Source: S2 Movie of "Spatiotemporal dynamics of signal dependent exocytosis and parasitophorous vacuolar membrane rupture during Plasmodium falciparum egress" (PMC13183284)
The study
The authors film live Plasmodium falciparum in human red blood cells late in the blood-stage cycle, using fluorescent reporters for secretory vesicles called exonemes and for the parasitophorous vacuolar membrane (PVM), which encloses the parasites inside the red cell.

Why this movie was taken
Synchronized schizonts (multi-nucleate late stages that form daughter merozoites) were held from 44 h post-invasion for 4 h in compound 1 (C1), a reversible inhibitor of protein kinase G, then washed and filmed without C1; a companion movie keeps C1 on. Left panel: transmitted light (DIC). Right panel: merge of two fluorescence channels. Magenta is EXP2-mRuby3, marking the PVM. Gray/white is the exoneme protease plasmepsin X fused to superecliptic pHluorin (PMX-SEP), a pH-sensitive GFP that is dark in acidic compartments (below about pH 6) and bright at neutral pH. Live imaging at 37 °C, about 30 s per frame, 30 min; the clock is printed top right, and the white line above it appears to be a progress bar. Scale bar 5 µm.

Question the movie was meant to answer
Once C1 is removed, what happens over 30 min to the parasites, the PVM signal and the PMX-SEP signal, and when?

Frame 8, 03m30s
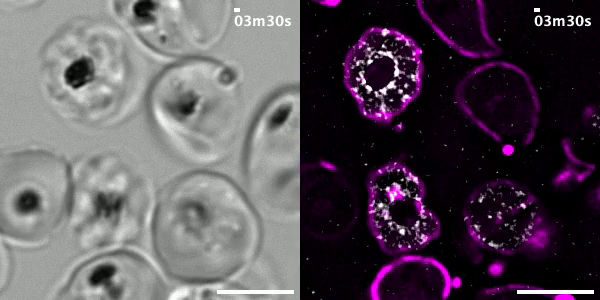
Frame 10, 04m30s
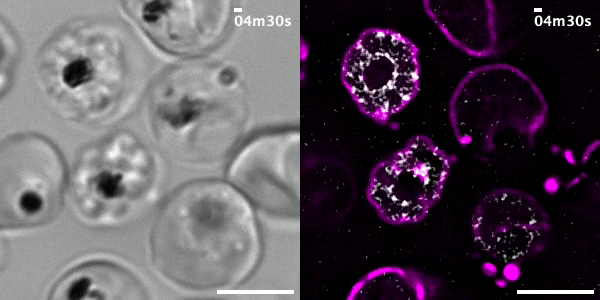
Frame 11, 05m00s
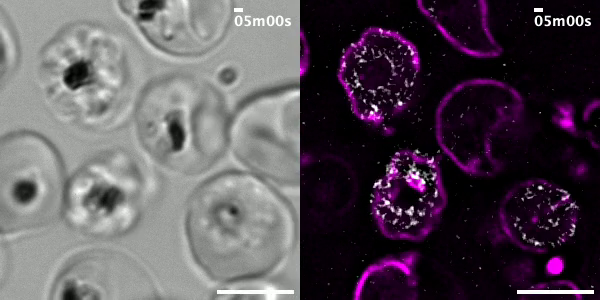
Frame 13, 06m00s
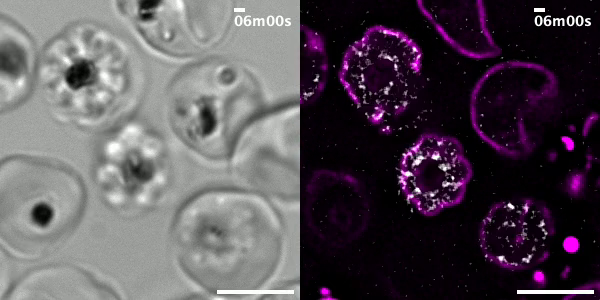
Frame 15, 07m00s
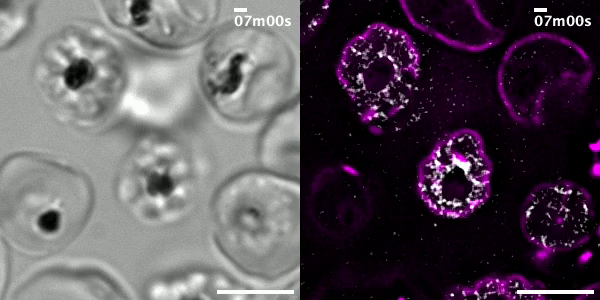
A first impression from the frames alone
Neutral PMX-SEP gathers where merozoites face the residual body, i.e. the presumed basal side. Seen: in two schizonts PMX-SEP joins into a nearly closed ring or band around the pigment, with separate puncta further out and dark merozoite interiors. Established: segmenting merozoites generally have their apical ends pointing outward and their basal ends toward the residual body. Inference: if exonemes discharged only at the apex, the strongest signal should lie under the PVM. An inner ring suggests basal or lateral fusion sites, cargo trapped in basal clefts, or cargo bound to residual body membrane. The lower schizont instead shows mostly peripheral puncta (frames 46-54), so the site may depend on maturity. The notes describe the ring but do not draw out the conflict with apical discharge.

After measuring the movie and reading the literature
Egress enzyme glow rings malaria pigment before release
Before malaria parasites burst out, the glowing egress enzyme at times forms a ring around the dark pigment at their centre, but image geometry and processing can account for much of it, so it does not show from which end of each daughter parasite the enzyme is released.

The tests that would settle the claim, apical and basal markers in three dimensions and proof that the cargo is outside the parasite, cannot be run on these movies. What can be checked is the ring.

It is there, but intermittently. In the upper schizont neutral PMX-SEP forms a nearly closed rim around the dark central body, covering 75% of the circumference in frames 7-8; the middle schizont shows it best in frames 8, 14 and 17. Widefield images of a thick, rounded parasite are brightest near the middle, so a non-fluorescent centre leaves a bright edge without any preferred discharge there. With puncta scattered at random under that weighting, the rim exceeds chance in 3 of the reader's 10 cell-frames, 6 of 18 upper-cell frames and 5 of 18 middle-cell frames, uncorrected. The middle cell's average profile is almost the expected one. The upper cell keeps an excess innermost shell, 1.91 against 1.42, with a dip outside it, which geometry does not predict.

Elsewhere the evidence is split. In S3 one schizont has a strong rim in 5 of 6 frames and another in none of 6. S10 shows 11-15 rings per frame, but these were chosen for brightness. C1-treated S1 shows no closed ring in four frames viewed.

The rim is not purely optical. Pigment holes in PfERC-depleted cells lack a clear rim in the published stills, ring orientation is not shared between cells, and simulated deconvolution changes the edge by only -1 to +26%. EXP2 has no matching rim in the upper cell in frames 7-10, but has inner signal in the middle cell in frames 7-8.

A basal reading goes further than this. Several S10 rings surround pigment where no separate merozoites are visible (not counted). Even true enrichment could be cargo released elsewhere and trapped, or vesicles neutralised inside the parasite, as reviewers noted. The upper cell's signal halves between frames 10 and 11, about when its vacuolar membrane opens; the middle cell is flat by one measure and falls from 38 to 29 by another, so focus or a general change is not excluded.

The paper shows the ring in Figs 2C, 3A and 7C without naming it and says the site, or apical origin, could not be located. Mukherjee and colleagues place PMX in apically located vesicles before discharge. The ring is partly confirmed and largely ordinary; the challenge to apical discharge remains untested.

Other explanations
A) True PMX-SEP enrichment at basal/lateral merozoite faces, in the cleft or on residual-body membrane: about 20%. For: TOP excess shell; S3 row 2 in 5 of 6 frames; TOP signal halves around PVM opening; MID has inner EXP2 signal at the rim in f7-8 (about 46-58, against 27-40 further out), which would fit vacuolar membrane reaching the residual body, though a bright EXP2 blob lies there. Against: S3 row 3 flat (0 of 6); MID average near the null; TOP EXP2 has no inner rim in f7-10 and only a small hump in f15-20; puncta at all depths; no markers. Fusion and later trapping cannot be separated at 30 s.
B) Intracellular neutral PMX-SEP (vesicles neutralised without fusion, or cargo before acidification): about 8%. For: raised by reviewers. Against: suppressed by C1/ML10; NH4Cl-unmasked vesicles in Figs 2F and 6A show scattered clusters without an obvious pigment ring (small stills, not measured).
C) Apical sites above or below the plane, or merozoites oriented inward: about 5% as sole cause, but nothing here excludes it.
D) Purely optical or deconvolution rim: about 2%; the toy overshoot is too small and -PfERC holes lack a clear rim.

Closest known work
Nearest opened: PMC9352755 (Mukherjee 2022, passages): PMX with SUB1 in exonemes, apically located vesicles by immuno-EM in C1-treated schizonts, PMX secretion blocked by C1. Same protein; differs in being fixed and before discharge, with no map of discharge and no pigment ring in the passages read. PMC13183284 (source, opened): same data, shows but does not name the ring, leaves the site unresolved. Not opened, abstracts only: PMC3649973 (PKG needed for SUB1 discharge into the PV), PMC8167364 (multimolecular protease complexes of SERA6 with the PV protein MSA180). Three searches returned no abstract reporting residual-body-facing exoneme discharge; that is a limited search. Left as new: only a quantified description of an intermittent rim in two cells.

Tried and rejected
1) Uniform-placement null: ring looked significant, but it ignores cell thickness; the weighted null removed much of the MID effect. 2) Instrument-fixed orientation of S10 rings: pooled coherence 0.40-0.54 vanished after recentring and testing by frame (p 0.55-0.90, 11-15 rings per frame), which goes against an optical-axis artefact; one of six first-harmonic tests gave p 0.046, not meaningful. 3) Toy deconvolution: too small alone. 4) Lower-schizont profile: centre hit the search limit, discarded. 5) S11 could not be opened (five-movie limit); Fig 7C stills used. 6) DIC pigment outline unreliable in MID, so the hole was found in PMX-SEP, which favours finding a rim. 7) Pigment tracking first crashed; MID seeds were then placed by hand.

